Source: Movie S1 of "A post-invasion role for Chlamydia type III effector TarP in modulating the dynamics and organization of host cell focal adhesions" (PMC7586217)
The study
The authors ask how infection with the intracellular bacterium Chlamydia trachomatis, and its secreted protein TarP, affect the focal adhesions, attachment and movement of host cells.

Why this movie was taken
It belongs to the cell motility assay comparing mock-infected with infected cells. It shows mouse embryonic fibroblasts (MEFs), most likely mock-infected (same protocol without bacteria), in an ibidi live-imaging chamber at 37 °C and 5% CO2. Single panel, transmitted-light DIC, no fluorescent marker. The coloured dots and lines (blue, green, red) are overlays: each cell was tracked by hand in ImageJ using the position of its nucleus, and the line is its path so far. One image every 10 min; 31 frames, about 5 h. No clock or scale bar is printed; the methods give an x/y calibration of 0.800001, with its unit not entirely clear.

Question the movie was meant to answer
How do individual cells move over about 5 h, for comparison between mock-infected and infected cultures?

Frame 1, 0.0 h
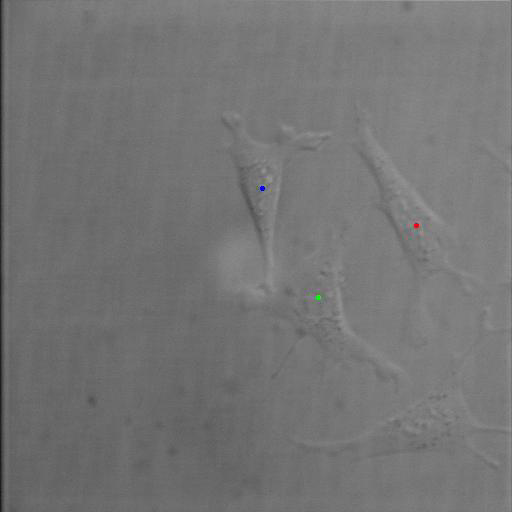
These mouse embryonic fibroblasts, most likely the mock-infected controls, crawl singly by coupling actin to adhesion. In fibroblasts generally, Arp2/3-driven actin polymerisation pushes out a lamellipodium, integrin-based focal adhesions anchor it, and myosin II contraction pulls the body forward once the rear adhesions let go. Adhesion turnover therefore sets the pace, and it is the step the authors suspect Chlamydia and TarP alter. This culture should supply the normal baseline, read out as the path of each nucleus; adhesions themselves are invisible in DIC.

The cells are already attached and well spread, sparse enough to have open substrate around them. The wedge-shaped cell has two protrusions at its broad end and a narrow process at the other, a shape that suggests a front and a tail. Its tail tip reaches the margin of the multipolar cell below, so the two may be touching. That neighbour is thin and flat, with a thick arm and a fine, taut-looking process that is probably a retraction fibre or an adhesive remnant. The third tracked cell is a spindle with processes at both ends, its direction undecided. An untracked cell nearby is also extended, with granular organelles crowded around its centre. One still frame cannot show which protrusions will win.

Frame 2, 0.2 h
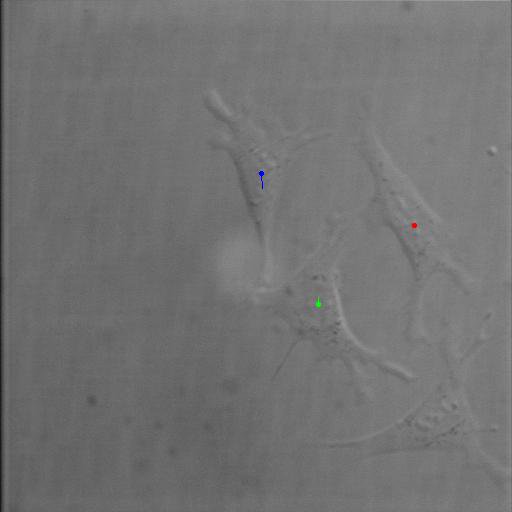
The wedge-shaped cell has committed to its broad end, and its nucleus has followed over these 10 minutes. Its leading protrusion has lengthened outward and a smaller one has appeared beside it, while the once thick, ruffled protrusion on the other side has thinned to a narrow strand. Probably actin assembly and new adhesions are favouring one side of the front. The tail tip has barely moved as the nucleus advances, so rear adhesions are probably still holding.

The multipolar cell's nucleus has shifted slightly the opposite way, away from the wedge cell's tail. Yet this cell also sends a thin protrusion toward the gap between its two neighbours and a new process from its far side, so it has no single front. Its fine process stays fixed at the tip, fitting an anchored fibre. The spindle's nucleus hardly moves, within hand-tracking error, although its edges are remodelling: protrusion alone is not yet producing net travel.

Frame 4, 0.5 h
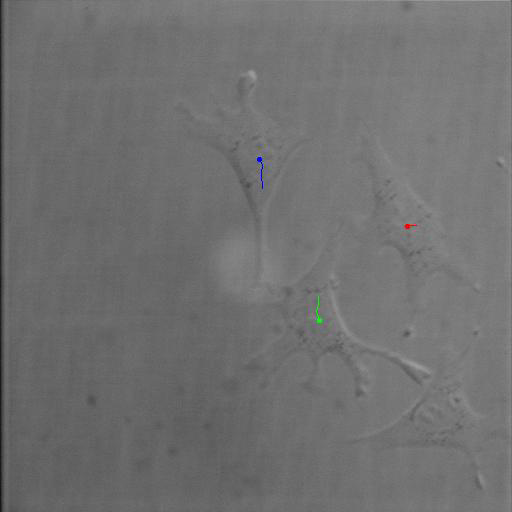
The wedge-shaped cell keeps one direction but rebuilds its front as it goes. The long leading protrusion I thought was winning has collapsed into short lobes, and a new blunt protrusion has then grown close to the nuclear path, alongside a thin one. The side strand has shortened. The nucleus keeps advancing the same way, but its steps shrink to about half the first one, while the tail thins and stays anchored. Polarity therefore probably lies in the whole front-rear axis, with individual protrusions only testing the substrate, and the held tail may be costing speed.

The multipolar cell is now gaining a front: its nucleus moves on away from the wedge cell's tail and several protrusions extend from that same side. Its fine process is no longer distinct, so that anchor was short-lived or has been overtaken by new spreading. Its thick arm has reached the untracked cell's margin, though DIC cannot separate contact from overlap.

The spindle cell broadens and its nucleus drifts sideways, toward the wedge cell's side. Its lower process has thinned to a faint strand ending in a small knob, probably retracting.

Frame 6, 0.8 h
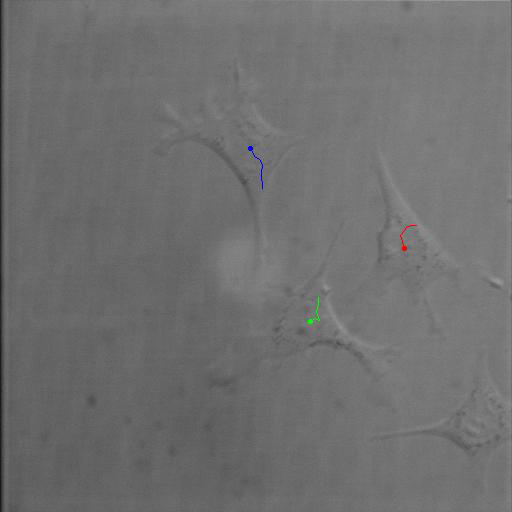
The multipolar cell loses the front it seemed to be gaining. Several protrusions first end in thick knobs, then the short ones disappear while the thick arm flattens into a thin fan. Knobs like these probably form when tip adhesions fail and cytoplasm gathers as the process recoils. Its nucleus stalls, then shifts sideways toward the flank holding its long remaining process, so I called its direction too early.

The untracked cell withdraws its margin from that thick arm, becomes compact and then moves away, trailing a long tail. This fits contact inhibition of locomotion, known in fibroblasts, but one encounter cannot exclude coincidence.

The spindle cell now polarises: its side lobe withdraws, its upper process narrows, and its nucleus turns toward the lower end and makes the fastest advance of the three. There a broad lamella and new process replace the retracted strand.

The wedge cell veers toward a flank bearing several lobes, its thinned tail still stretched behind.

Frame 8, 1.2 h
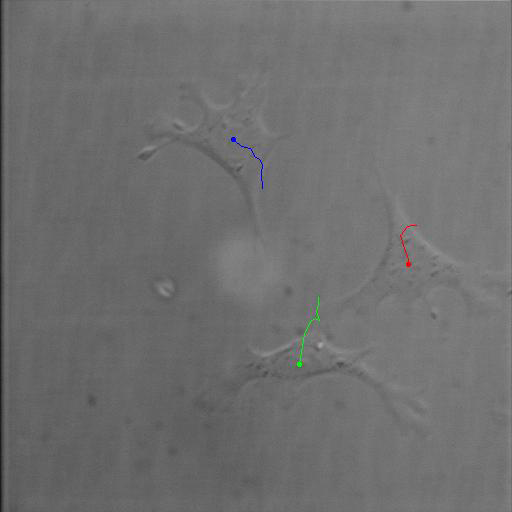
The multipolar cell finally travels, probably because its rear lets go. The long process pointing toward the gap between its neighbours first thins to a faint strand, then disappears, and the nucleus makes its largest step away from it so far, more than twice the previous one. This fits stored myosin tension released when the rear adhesions fail. The body now hangs as a crescent between two spread arms, its concave edges probably tensioned between adhesion sites. The spindle cell's new side arm reached this cell's margin just before the jump and the two then separated, so contact may also have contributed.

The spindle cell is no longer a spindle: its front broadens into two divergent arms with scalloped edges between them while the upper process fades. Its nucleus slows, perhaps because the arms pull in different directions.

The wedge cell keeps its steady sideways course, but one leading process now ends in a knob, probably retracting. The untracked cell has left the field.

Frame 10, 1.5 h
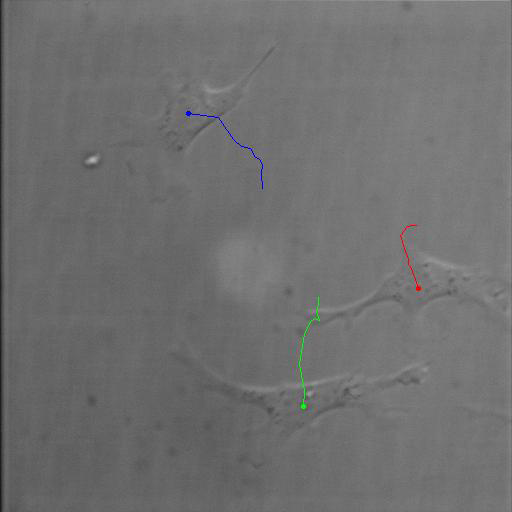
The wedge and spindle cells speed up as they shed old attachments, which fits rear release as one step that limits their pace, although 10-minute sampling cannot show whether release came before the pull. The wedge-shaped cell shows it best: its long-anchored tail disappears within the first 10 minutes, the body becomes compact, and its nucleus takes steps about three times its earlier average. Stored myosin tension probably drives the recoil. The cell also turns: a process on its far flank narrows into a straight, taut new tail, and the nucleus moves away from it.

The spindle cell stays slow while its upper process persists, and a thin protrusion sent out between its two arms fails. Its nucleus jumps only in the second step, by when the upper process has gone. Its side arm extends over substrate the multipolar cell has vacated.

The multipolar cell keeps its direction but slows after a large first step. Its fan-like and knobbed arms give way to two extended arms that now trail or lie sideways, while a broad protrusion forms ahead of the nucleus, a more coherent front.

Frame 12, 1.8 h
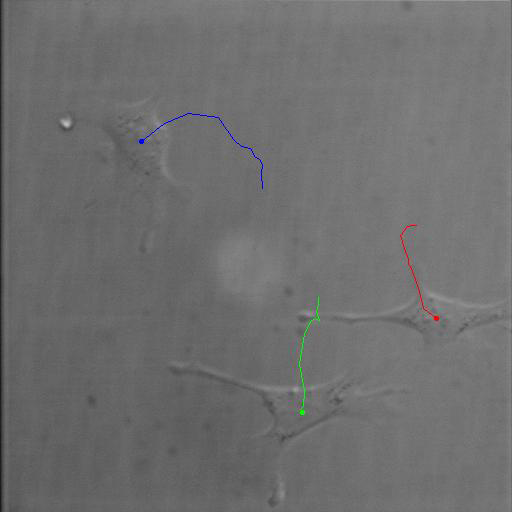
The cells no longer keep to one rule: the wedge cell shows rear release need not set the pace. Its nucleus keeps taking large, similar steps, curving onward, even though its taut tail persists for the first 10 minutes, thinner and beaded; the tail's later loss brings only a marginally longer step. A spread, adherent front probably supplies enough traction while the weakening tail yields. The rear is now a smooth concave edge, with one side process remaining.

The multipolar cell nearly stalls, so I called its front coherent too early. That broad protrusion narrows to a point, from which a long thin process with a knobbed tip extends; whether the process is exploring or retracting is unclear. One arm stays long and becomes narrow, while its opposite arm loses its knob and gives way to thin processes. Tension is probably balanced among several anchors.

The spindle cell's side arm becomes a thin, straight strand with a still-anchored tip, and its nucleus veers away toward the opposite arm at the field edge. Today's protrusion is thus becoming tomorrow's tail.

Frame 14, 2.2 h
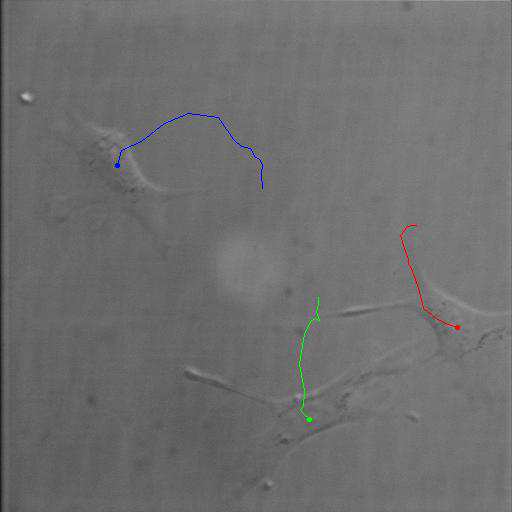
All three cells slow or stall while their old attachments slip without fully letting go. In the spindle cell the strand-like tail begins to yield, its tip sliding toward the body, mostly in the second 10 minutes, yet the tail still runs out from the body and the nuclear steps shrink. Partial slipping therefore brings no speed. The tail necks thin near the body with a swelling farther out, so how much tension it still carries is unclear.

The wedge cell's two nuclear steps also shorten, and the second bends sharply. Over that step its upper rear corner, which had spanned a concave edge, collapses into a crumpled margin, while a thin sheet spreads on the opposite flank. The nucleus turns toward that sheet, so losing one anchor and gaining traction elsewhere probably redirects the cell.

The multipolar cell takes one modest step and then stops, but spreads broadly toward the spindle cell, its fine processes nearing that cell's margin. The long arm opposite shortens into a club-ended strand, probably losing its grip. A wide lobe replaces the knobbed process, leaving several directions open.

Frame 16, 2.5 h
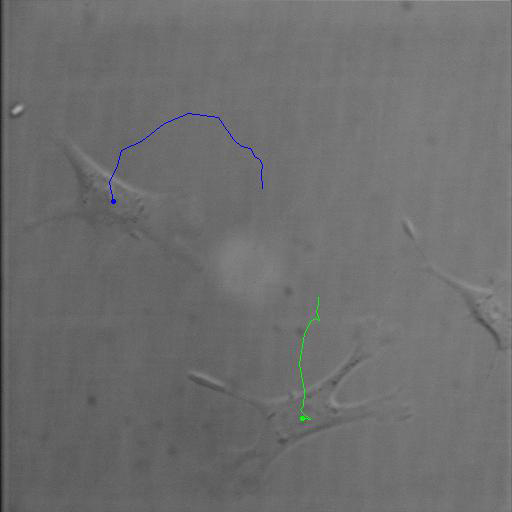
The wedge cell turns its new sheet into a working front. Its nucleus advances at an even, moderate pace, bending slightly toward a lamella that spreads on the flank away from its concave rear. The rear corner I read as a lost anchor sharpens again within 10 minutes, restoring a smooth, taut-looking edge, so that collapse was temporary. Travel continues between this corner and a long side process, probably because the broad front outpulls them.

The multipolar cell still goes nowhere: its nucleus edges back slightly. The sheet toward the spindle cell splits into two arms whose knobbed tips then spread again into thin fans, while the club-ended strand opposite barely slides. I called its grip lost too early; opposing anchors probably still balance.

The spindle cell loses its side tail completely in the first 10 minutes, and its nucleus takes a step about twice the previous one, away from its multipolar neighbour. Tail loss and travel coincide here, so tension freed at the rear, contact-induced repulsion, or both may explain the jump. Its upper corner lengthens back along its old path, then thins to a knobbed strand as the body reaches the field edge and tracking stops.

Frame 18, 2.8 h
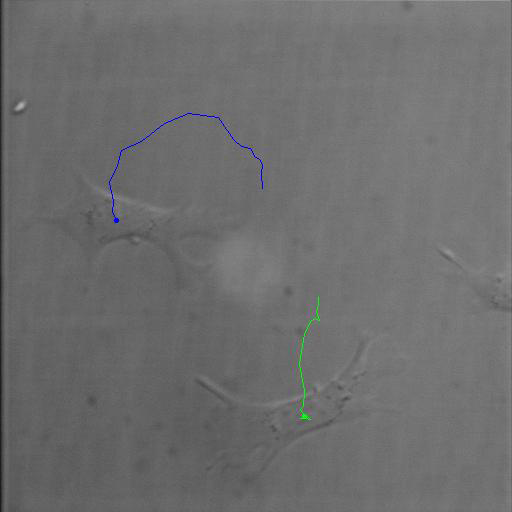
The wedge cell's front comes under strain and its travel slows: each of its two nuclear steps is about half its previous pace. Its broad lamella gives way to two divergent arms with a smooth, concave edge between them, clear only by the end. Adhesion probably persists at the arm tips while the unanchored edge between is drawn in by actomyosin tension. The cell still advances because its rear corner now slides after the body and fades.

The multipolar cell remains stalled, its nucleus shifting within hand-tracking error, while its edges keep turning over. The fan facing the spindle cell briefly thickens at its tip, then thins to a slender arm; a knob appears on the opposite lobe and is gone 10 minutes later. The club flattens into its strand, whose tip barely slides, so opposed anchors probably still hold.

The spindle cell slides mostly out of the field, its granular rear still in view, with its knobbed tail following, faster in the second step, as expected if its grip is yielding. A faint, broader process lies beside that tail, so this rear may also be spreading again. Any forward jump of the nucleus is out of view.

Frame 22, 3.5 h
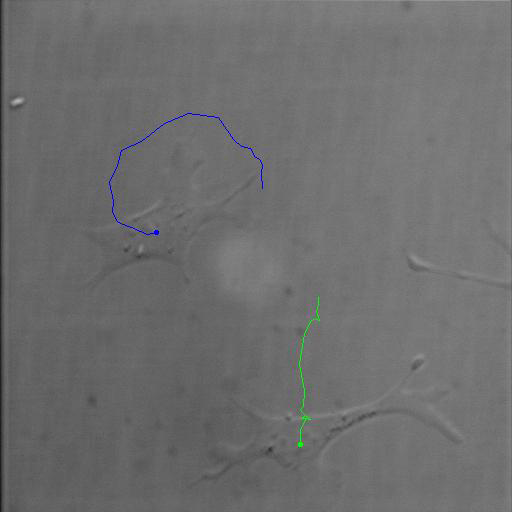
The multipolar cell breaks its stall, probably because its opposing anchors lose balance. Its club-ended strand first thins, and in the same 10 minutes that its tip pulls in, the nucleus begins two clear steps after two negligible ones. This fits rear release, as the earlier notes supposed, but a long lobe has also extended from the lower flank, and the nucleus heads toward that side rather than along the arm reaching the spindle cell's side. New traction there may therefore contribute. The arm lengthens and forks, and one branch then ends in a compact knob, probably recoiling, so a long protrusion alone does not steer the cell.

The wedge cell repolarises, turning toward its former side process. This region grows into branched protrusions reaching back toward its starting point. Its nuclear steps lengthen over three intervals, then shorten, while the concave-edged former front becomes a flank. New traction probably reorients it without full detachment.

The spindle cell's rear did not simply yield, as I thought: within 10 minutes a process reaches back into the field, then barely retracts, its end thickening. Probably it is a renewed protrusion.

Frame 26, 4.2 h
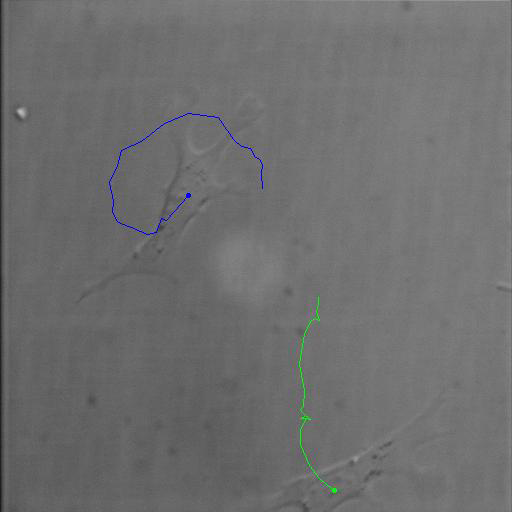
The wedge cell completes its turn by holding its rear while rebuilding its front. Its side corner beside the nucleus withdraws by 3.8 h and the body narrows into an axis, yet the nucleus makes only small steps until the last 10 minutes. It then jumps slightly farther than in its fastest earlier step, as the front opens into two arms with a smooth concave edge between them, probably drawn taut between adhesions at their tips. The tail stays anchored and its own concave edge persists, drawing in only slightly at one end, so traction from the front arms probably drives this jump.

The multipolar cell does the reverse. Its longest step comes first, as a short upper process disappears, and then it slows, curving beneath its forked arm. Its opposite process, anchored as a straight strand until 4.0 h, pulls in with no faster nuclear step; attachments beyond the field may hold the cell. I called the knobbed branch a recoil, but it re-spread within 10 minutes before thinning.

The spindle cell's process withdraws in uneven jumps, suggesting stick-slip adhesion, so any renewed protrusion was brief.

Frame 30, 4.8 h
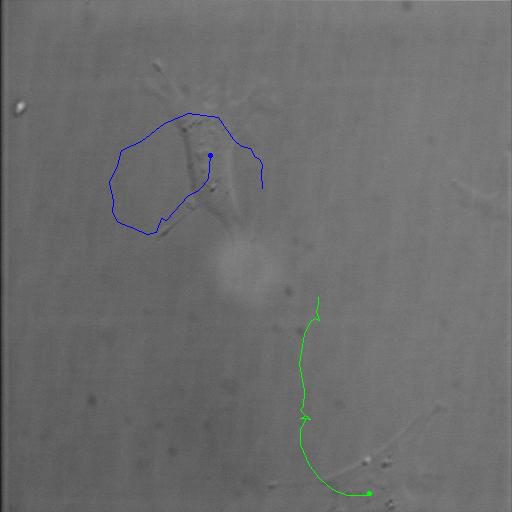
The wedge cell again moves fastest when its rear lets go most. Its tail narrows from a concave-edged sheet to a straight strand whose tip slips a little, holds, then slips about twice as far, while the nucleus makes three small steps. In the last 10 minutes the tip recoils roughly twice as far again and the nucleus makes a step more than twice as long. Stored myosin tension probably drives both, yet the earlier slip shows that a yielding tip alone does not speed the cell. The two-armed front I credited with the previous jump did not sustain speed: it gives way to several branching protrusions. A side lobe appears and is gone by the end, leaving a taut edge, while a new flank process becomes a second trailing corner.

The multipolar cell slows almost to a stop. Its forked arm is now one thin strand whose tip slips back only late, and a trailing process shortens without speeding the nucleus.

The wedge cell has nearly looped, its displacement about one-seventh of its path, against roughly three-quarters for the multipolar cell. Steady crawling is thus not directional persistence. A process enters from beside them, possibly the spindle cell's.

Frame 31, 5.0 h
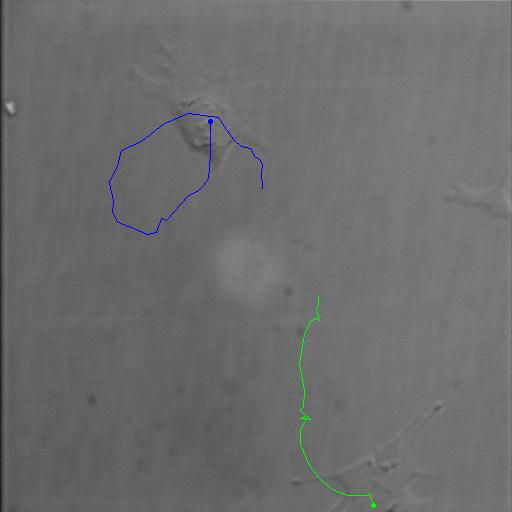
The wedge cell makes one of its longest nuclear steps as it lets go of its remaining rear attachments, the clearest final case of release and travel coinciding. In 10 minutes its straight tail and second trailing corner both vanish, leaving a compact body with only a short taper and a faint flank strand. Stored myosin tension probably drives the recoil, although one interval cannot show whether release came before the pull. The branched front becomes low, indistinct lobes, and the nucleus almost rejoins its earlier path.

The multipolar cell's trailing process also slips forward, but its nucleus takes only a modest step, turning sharply toward the field edge. The upper strand's tip holds and thickens into a knob, so that anchor probably still resists. The entering neighbour's process has broadened.

Over 5 h both cells crawl with uneven, adhesion-limited steps, one looping, the other keeping about three-quarters of its path as displacement. Whether infection alters this requires the infected movie.

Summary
These fibroblasts crawl singly: actin-driven protrusions test the substrate, adhesions hold some of them, and contraction moves the body unevenly. The wedge-shaped cell advanced with an anchored tail until about 1.2 h. It sped up as that tail disappeared by 1.3 h, but it also kept moving quickly while a new tail persisted. It slowed from about 2.0 h and was slowest around 3.0 h, repolarised toward a side process by 3.5 h, jumped at 4.2 h with its tail still anchored, and looped back near its earlier path with a large step as its last rear attachments vanished at 5.0 h.

The multipolar cell changed fronts until 0.8 h and made its largest step as a rear process vanished by 1.2 h. It then stalled from about 1.5 to 3.2 h between opposed processes, apart from one modest step. It moved again from 3.3 h, curving toward the field edge. The spindle cell polarised at 0.8 h, travelled in bouts, jumped as its side tail vanished by 2.3 h, and its nucleus was no longer tracked from 2.5 h. Adhesion balance probably governs these pauses and jumps, but slipping tails did not always bring speed, and adhesions were never imaged directly.

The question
The movie answers it for individual cells: each nucleus moves in bouts, with turns and stalls. The 5.0 h frame shows the contrast best. The wedge cell's path is about one and a half times the multipolar cell's, yet its displacement is only about one-fifth of its path (one-seventh at 4.8 h), against three-quarters for the multipolar cell. The spindle cell had kept roughly four-fifths at 2.2 h, but over a shorter track, so it is not directly comparable. The companion movie of the same length and format shows cells with large inclusion-like vacuoles, which these cells lack, so this culture is very probably the mock control. If the scale is the same, its two tracked cells cover only about 40% of the wedge cell's path and 60% of the multipolar cell's, and their longest 10-minute steps are about half as long. That fits slower movement after infection, but three cells against two, one lost midway, cannot establish it. Absolute speeds need a certain calibration.

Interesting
1. Complete loss of a rear process coincided with a nuclear jump in all three cells (wedge 1.3 and 5.0 h, multipolar 1.2 h, spindle 2.3 h), whereas partial slipping did not (spindle 2.2 h, wedge 4.7 h), and the wedge cell also jumped at 4.2 h with its tail anchored. Rear adhesion may limit speed only when a tail carries tension and the front cannot outpull it. Moderately sure of the pattern, less of the cause, because release and pull fall within one 10-minute interval. Test: image paxillin-GFP with traction force microscopy at 10–30 s intervals, then laser-cut tails.

2. The untracked cell withdrew and left after the multipolar cell's arm reached its margin (0.5–0.8 h), suggesting contact inhibition of locomotion. Low confidence: one encounter, and DIC cannot prove contact. Test: score many collisions against cells turning without contact, and block candidate Eph–ephrin or cadherin signalling.

3. The wedge cell looped back to its own path (3.5–5.0 h). It might sense matrix or membrane left behind, as motile cells on micropatterns are guided by their own long-lived footprints (PMC8257581), or simply turn persistently. A tracked cell in another control movie of this study also made a wide loop over 10 h, so looping is not unique to this cell. The loop is certain, the cause a guess. Test: compare many tracks with a persistent-random-walk model, label deposited fibronectin, and watch whether cells turn at these trails.

